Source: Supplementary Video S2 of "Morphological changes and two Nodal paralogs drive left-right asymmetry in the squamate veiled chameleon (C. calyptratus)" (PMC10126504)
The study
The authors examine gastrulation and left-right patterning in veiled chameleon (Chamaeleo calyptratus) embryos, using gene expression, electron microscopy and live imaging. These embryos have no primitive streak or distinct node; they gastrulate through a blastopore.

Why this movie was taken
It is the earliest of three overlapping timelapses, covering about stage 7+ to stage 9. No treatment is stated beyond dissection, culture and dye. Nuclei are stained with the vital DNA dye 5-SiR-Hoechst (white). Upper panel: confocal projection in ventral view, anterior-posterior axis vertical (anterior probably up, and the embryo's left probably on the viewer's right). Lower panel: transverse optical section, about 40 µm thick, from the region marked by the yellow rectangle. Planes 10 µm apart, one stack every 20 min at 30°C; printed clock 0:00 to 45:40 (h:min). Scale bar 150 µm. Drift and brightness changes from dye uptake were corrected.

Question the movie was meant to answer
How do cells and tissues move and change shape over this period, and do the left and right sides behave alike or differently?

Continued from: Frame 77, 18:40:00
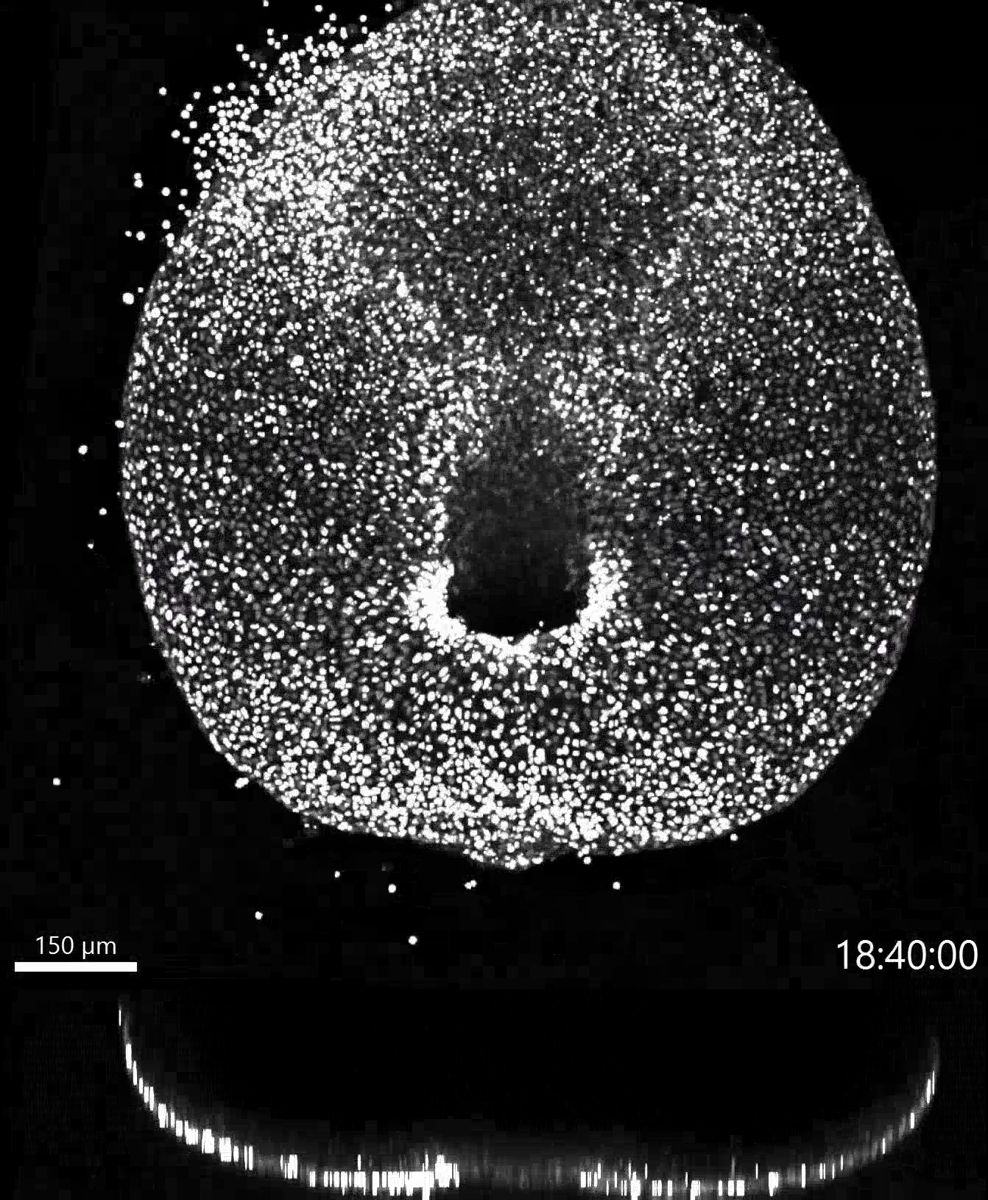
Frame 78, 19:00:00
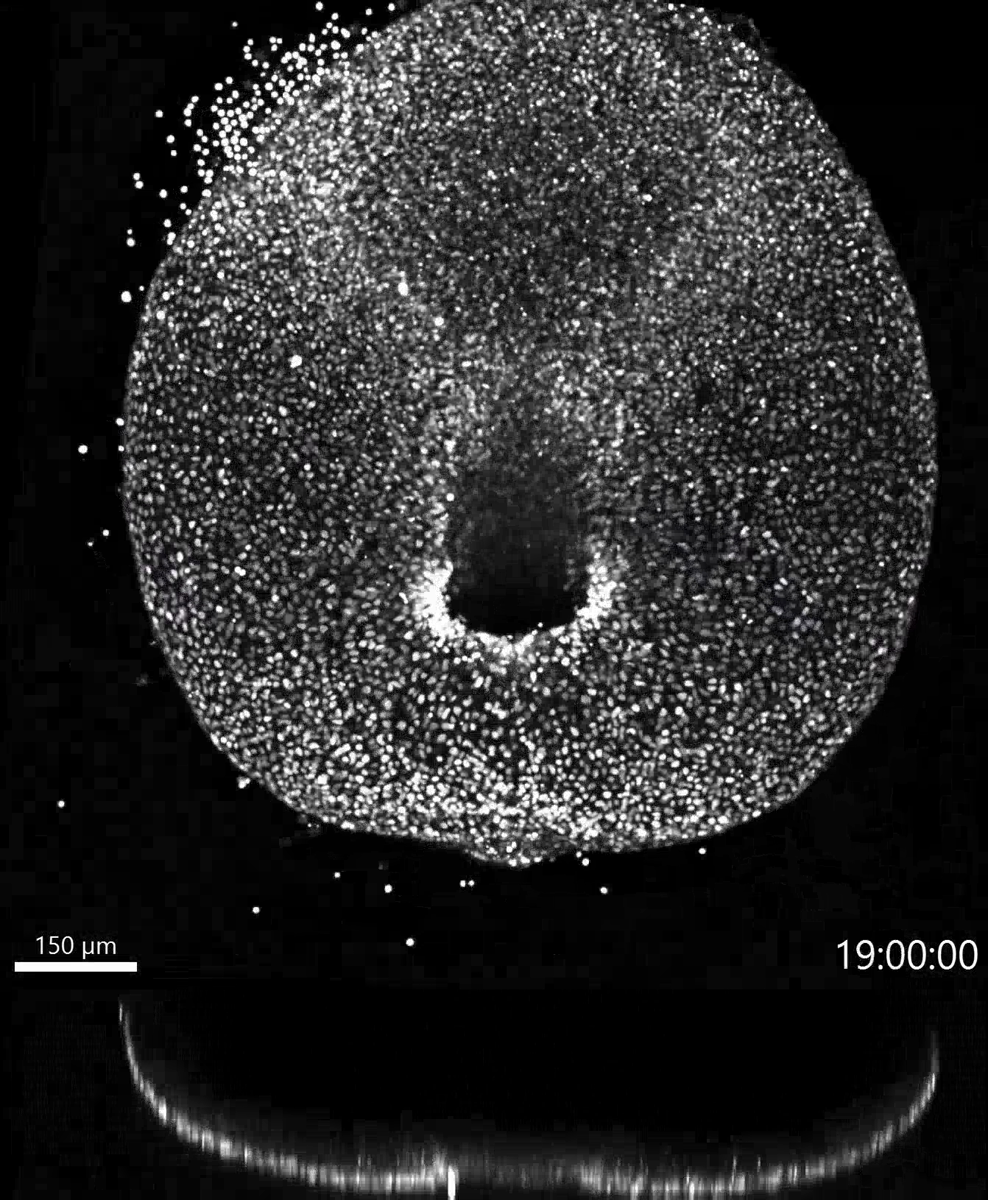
The embryo did not visibly remodel over this single 20-minute step. The blastopore's lateral lips, posterior rim and explant margins stay in place, as expected when closure of a few percent takes hours. The sudden dimming of nuclei across both sides is a brightness or staining adjustment, not synchronised loss of DNA or cell death.

With less saturation, individual nuclei separate, and both rim corners still stand out against their neighbours. Local crowding or stacking of cells there therefore remains likely, although the lobes look smaller than they did under saturation. The probable right lobe still looks slightly larger, without showing that its cells move differently.

The transverse section now resolves a thin, smooth sheet on both flanks, continuing dimly across a nearly level midline. Some of the apparent broadening of the paramidline ridges was probably saturation too, whereas the nearly level midline holds up.

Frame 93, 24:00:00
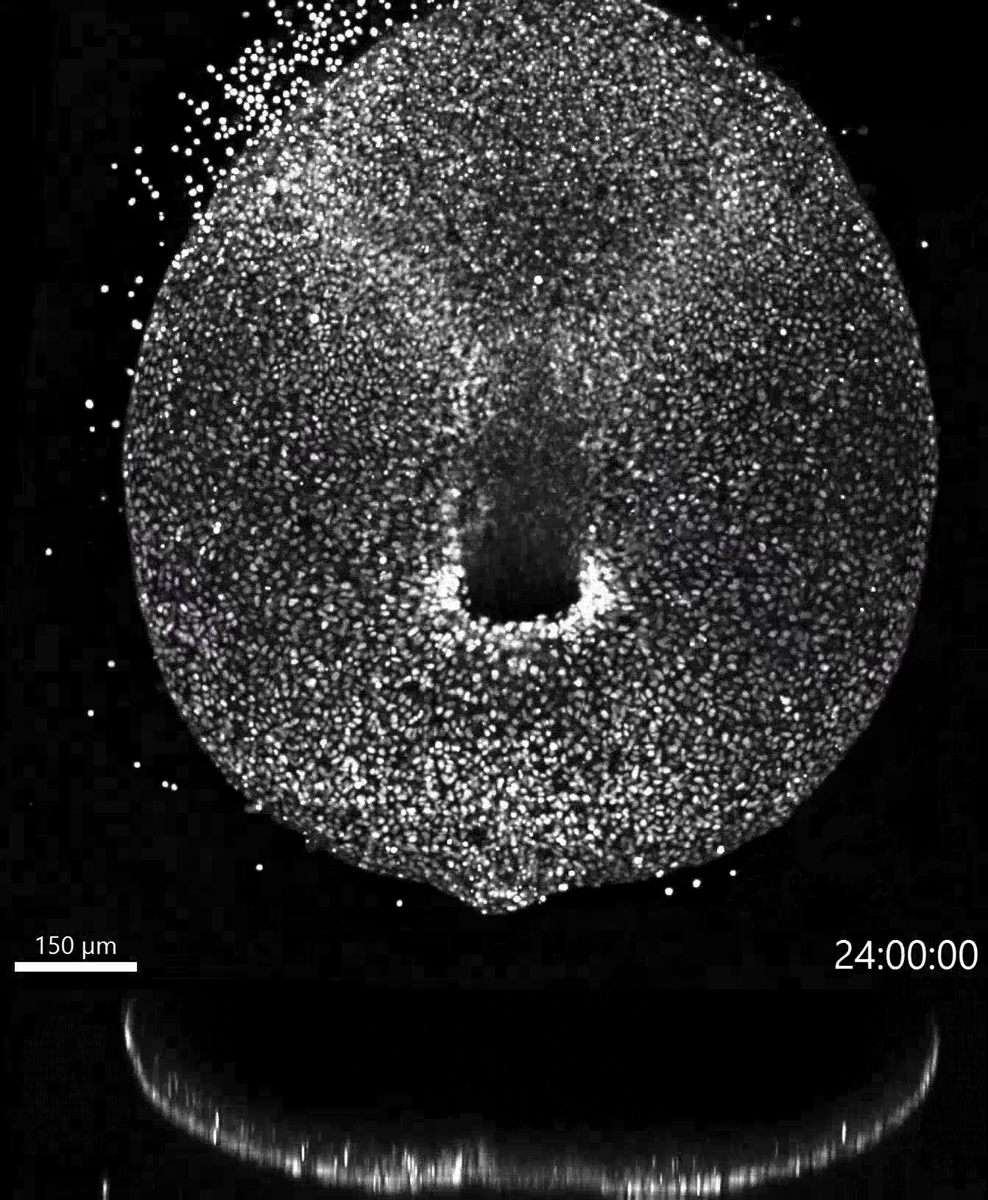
The blastopore closes faster again, losing roughly 17% of its ventral width with almost no change in explant width, while the midline ahead keeps streaming forward. Cells near both lips move medially at about 5–6 µm/h, faster than the edges, so packing or inward turning at the lips continues. Midline tissue runs forward at about 12 µm/h relative to the outer flanks, slower than in the first hours but still mirror-symmetric.

Farther forward, two oblique bands of stronger nuclear signal meet at the midline as a clearer V, probably thicker or layered tissue. The forward stream slows from about 11 to 5 µm/h on passing this region, so cells may be piling up there.

The posterior lip advances slightly and straightens. The posterior margin extends backward into a blunt midline point, lengthening the lip-to-margin distance by nearly a quarter, yet nuclei behind the lip hardly move backward. The extra length is therefore more likely a curved edge unrolling into view than axial extension.

In the frame the probable right lip moves slightly more this time, reversing the earlier tendency, so those edge differences do not mark a stable left-right bias. The transverse section remains nearly level at the midline.

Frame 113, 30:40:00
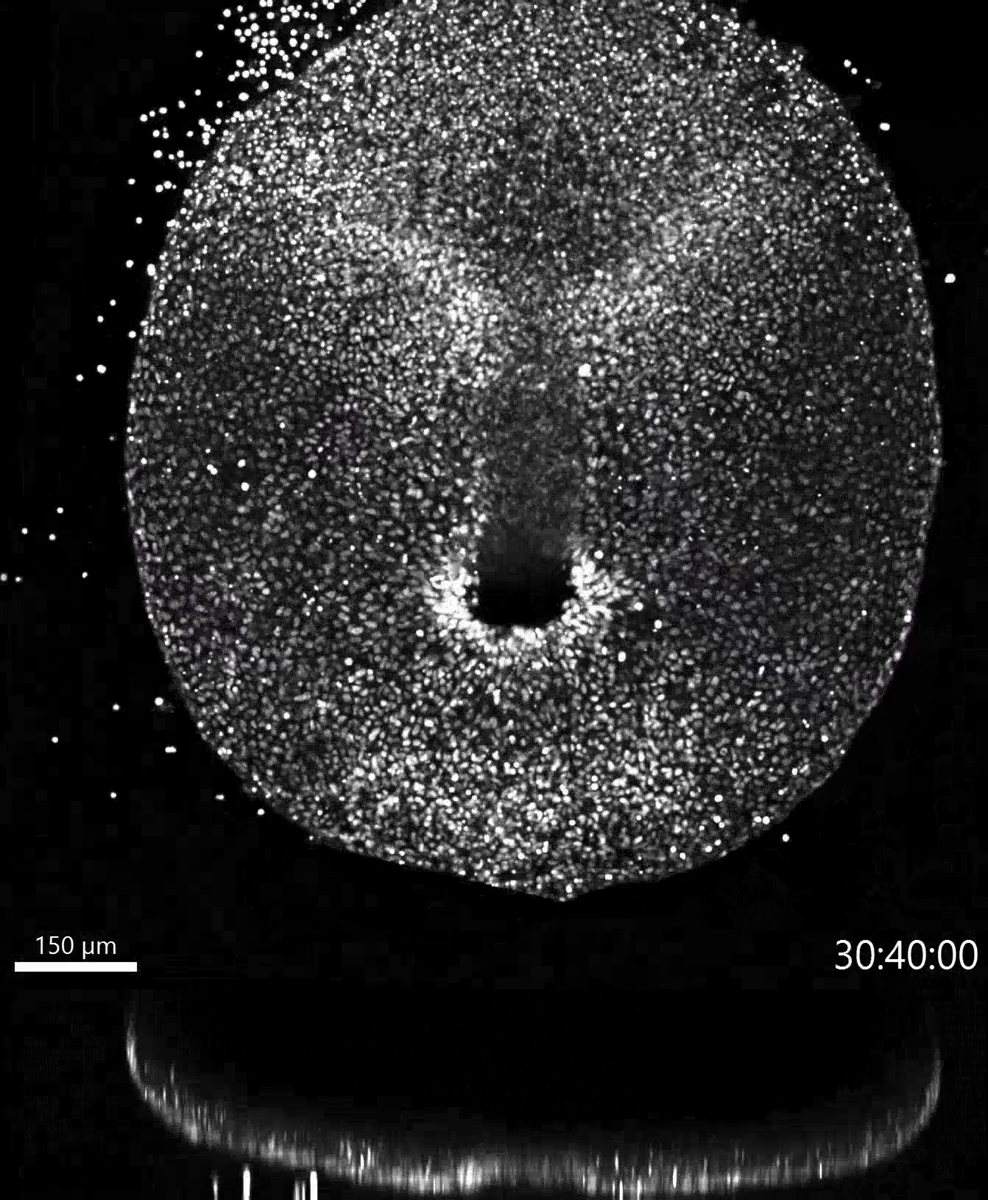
The blastopore keeps closing from both sides and becomes rounder. Its ventral opening loses roughly another 15% of its width at constant explant width, and flank cells approach both lips at about 3–5 µm/h, so closure still shows no left-right bias. Behind the opening the behaviour differs: the posterior lip stays nearly still while cells behind it move slowly backward, about 3–4 µm/h. In turtle, involution likewise occurs at the anterior and lateral lips but not at the posterior lip (PMC2442194).

Elongated nuclei increasingly point toward the opening on all sides. Beside it, this probably reflects cells drawn toward or over the lip; behind it, cells moving away suggest stretching instead. Tilt on the lip's slope could add to both.

Midline tissue keeps streaming forward at about 10 µm/h, and the roof narrows into an almost parallel-sided strip with a shorter dark recess. The stream supplies tissue from behind while the flanks press in from the sides. The anterior V sharpens, with both arms developing together where the stream slows.

The pointed posterior margin blunts along a straightening edge, which may be a limit of the recorded field rather than tissue retreat. The transverse section remains nearly level.

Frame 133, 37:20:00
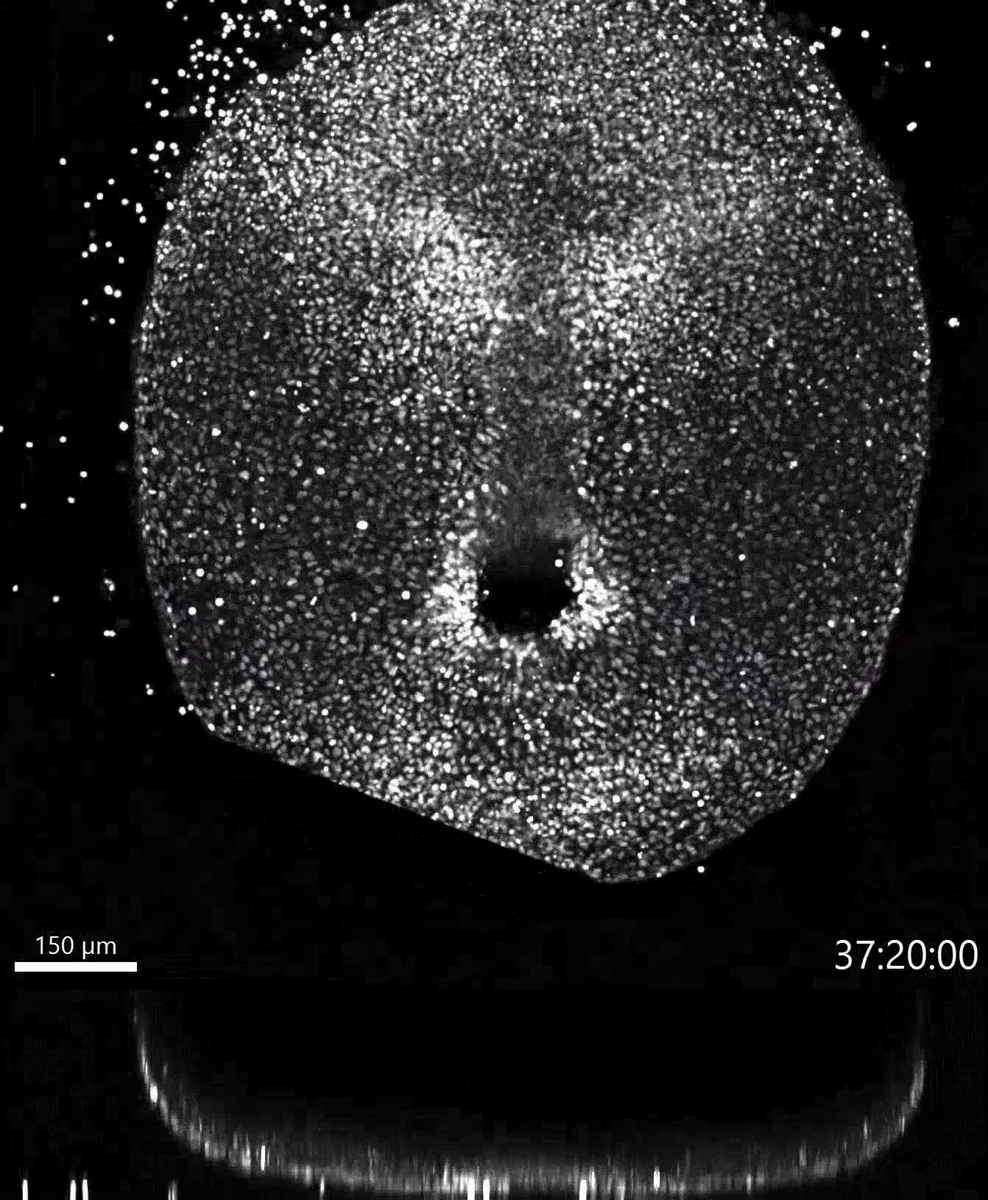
Closure of the blastopore has stalled, but the tissue around it has not. The opening's width hardly changes, yet midline tissue still streams forward at about 10 µm/h and the inner flanks still move medially at about 3–4 µm/h. Cells arriving at stationary lips must pack, stack or turn inward, so a still edge does not mean internalisation has ended. Crowded cells accordingly extend forward around the opening's anterolateral edges as a more enclosed, irregular ring.

Behind the opening, cells move backward at about 5–7 µm/h, faster than the lip itself. This spreading probably explains why the band at the posterior midline thins to leave two denser side clusters; cells are not visibly converging on that lip.

Ahead of the opening, the midline strip narrows and appears longer between the anterior V and the recess. The forward stream accounts for part of this lengthening; intercalating chordal cells or flank tissue converging over them could account for the narrowing. The medial parts of both V arms thicken. The brighter probable right arm does not demonstrate asymmetric movement, and the transverse midline remains level.

The straight oblique posterior margin probably marks the recorded field's edge after drift correction, not the tissue's true limit.

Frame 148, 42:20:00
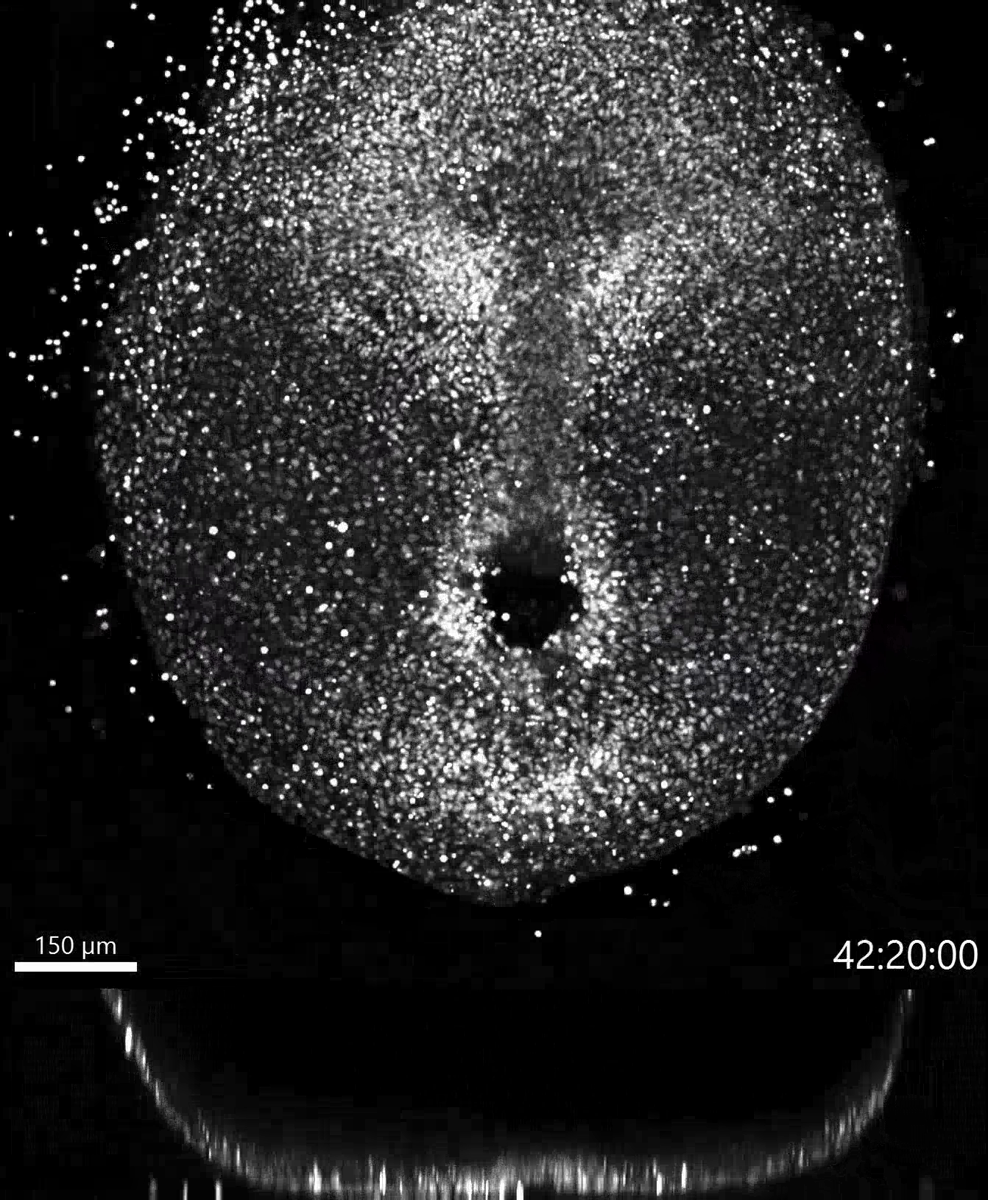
The blastopore's opening changes shape without closing, although flank tissue still converges on it. Both flanks move medially at about 5–6 µm/h, if anything faster than before, while the opening stays about as wide and its posterior edge draws back slightly into a blunt point. Crowded cells continue forward from the lateral lips in converging tracts that reach the midline strip, giving the rim a teardrop outline. Forward streaming of the midline slows to about 6 µm/h. The medial ends of the V stay closely apposed to the narrow roof on both sides, while a denser crescent becomes clearer behind the blastopore, through local packing, layering or folding.

The explant's outer outline widens slightly on the probable right, where its wall leans outward in the transverse section, while lower down both walls move inward. That looks like tilting or rounding up of the explant, which could also contribute to the flank movement. The midline structures remain nearly symmetric, and the midline may rise very slightly.

The rounded posterior margin is now fully in view, confirming that its straight edge was cropping. Round bright bodies, probably dying cells, become more scattered over the sheet only late in this interval. They increase after closure had already stalled, so cell death is not an obvious cause of the stall.

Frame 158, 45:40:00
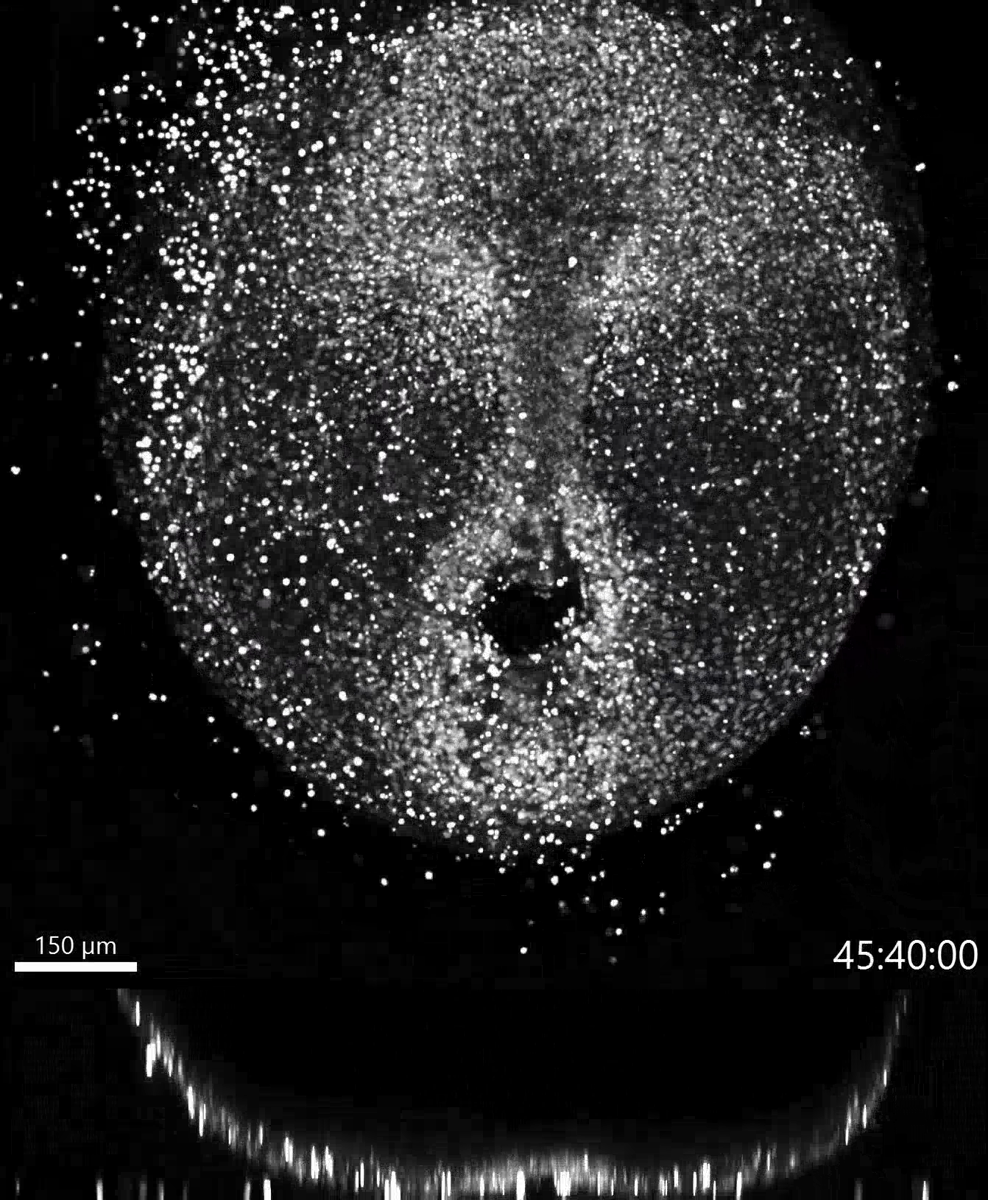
The explant now appears to be failing in culture: movement fades and probably dying cells multiply. Midline tissue barely streams forward any more, at about 2–3 µm/h, and the paired flows are no longer clear. Round, bright bodies nearly double over the flanks, more on the probable right, and pile up along the anterior right margin, while the V and rim lose contrast. Because closure had stalled hours before this increase, damage better explains the loss of flow than the stall itself.

The ventral opening stays about as wide, but its dark part shortens as nuclei become visible across its anterior wall, leaving an uneven front edge. Midline tissue may be descending or a bridge forming there, though tilting could expose the wall equally well. Behind the opening, the tissue shortens by nearly 20%, much of it abruptly after 44:00, when nuclei briefly look smeared by movement. Such speed fits edge recoil, curling or shifting better than axial growth. The blunt posterior point seen at 42:20 has rounded off, so it was only transient.

The midline arches slightly dorsally again, and the probable right wall slopes farther inward. By the end, both sides have narrowed the blastopore, without a consistent left-right bias in visible tissue movement.

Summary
Chameleon embryos gastrulate through a blastopore, where surface cells turn inward and contribute mesoderm and endoderm. Here the whole ventral sheet flows in a mirror-image pattern: midline tissue streams forward from the blastopore while the flanks first sweep outward and backward, then converge on the opening.

From 0:00 to 9:40 two counter-rotating flows dominate, with the midline running forward about 20 µm/h relative to the outer flanks, while the arched midline roof flattens. The explant's early spreading, mostly in the first 80 minutes, may be relaxation. From about 9:40 the flanks near the blastopore move medially. Between 6:00 and 30:40 the opening narrows from about 220 to 120 µm while the explant hardly changes width, so closure is local. Cells reach the lateral lips faster than the lips move, so nuclei crowd there or turn inward. The midline keeps streaming forward, travelling roughly 300 µm by 41:20, and becomes a slender strip meeting a V-shaped pair of denser bands, clear from 24:00.

Between 30:40 and 37:20 the opening stops narrowing, yet midline streaming and flank convergence continue until about 42:00. Probably dying cells multiply only after that, so damage explains the final loss of movement better than the stall. In the study's two later timelapses, a smaller opening persists for many hours while the head region folds, so a persistent opening is not itself a sign of failure.

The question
The movie largely answers how tissue moves. From 2:00 to 9:40 it shows forward midline flow and backward flank flow; from 9:40 to 30:40, lips closing as the flanks converge; and from 37:20, flow continuing around a stalled opening.

Left and right behave alike. After removing a slow turning of the explant, about 6° over the first 19 h, mirror-image regions differ by only about 2 µm/h, against a midline-to-flank shear of 12–23 µm/h during the first 37 h. This turning also accounts for much of the apparent extra movement of the left lip between 6:00 and 18:40. Density and debris differences on the right do not predict unequal flow, and late differences fit tilt or damage. In chick, the comparable paired flow becomes faster on the right (PMC11831138), so its absence here is informative.

This argues against large asymmetric tissue movement up to about stage 9, but not against subtle cell-scale bias, a rotation that is itself biological, ciliary flow, asymmetric gene expression or later asymmetry. It is one embryo, followed as tissue patches in a flat projection.

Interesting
1. *Paired flows resemble chick polonaise movements* (2:00 to 9:40). Epiblast, hypoblast or newly internalised cells could carry them, pulled by the blastopore or pushed by cells entering the inner layer. I am confident of the flow, but unsure of the layer. Layer-specific membrane labelling would identify it; blocking internalisation or planar polarity signalling would test the driver.

2. *The lips behave differently* (13:00 to 37:20). Cells approach the lateral lips, stream forward from the anterior side and move backward from the posterior lip. Turtle also lacks involution at the posterior lip (PMC2442194). I am confident of the directions in projection; whether cells actually pass over the lateral lips needs photoconversion and deeper imaging. Actin and phospho-myosin staining with laser cuts would test rim tension.

3. *A bilateral V sharpens where the forward stream slows* (24:00 to 37:20). Cells may pile up there, or it may mark the edge of spreading mesoderm or folded endoderm. I am confident that it is bilateral; its identity is a guess. Sections stained for mesoderm and endoderm markers, in explants and in embryos fixed from the egg, would identify it and exclude a culture effect.

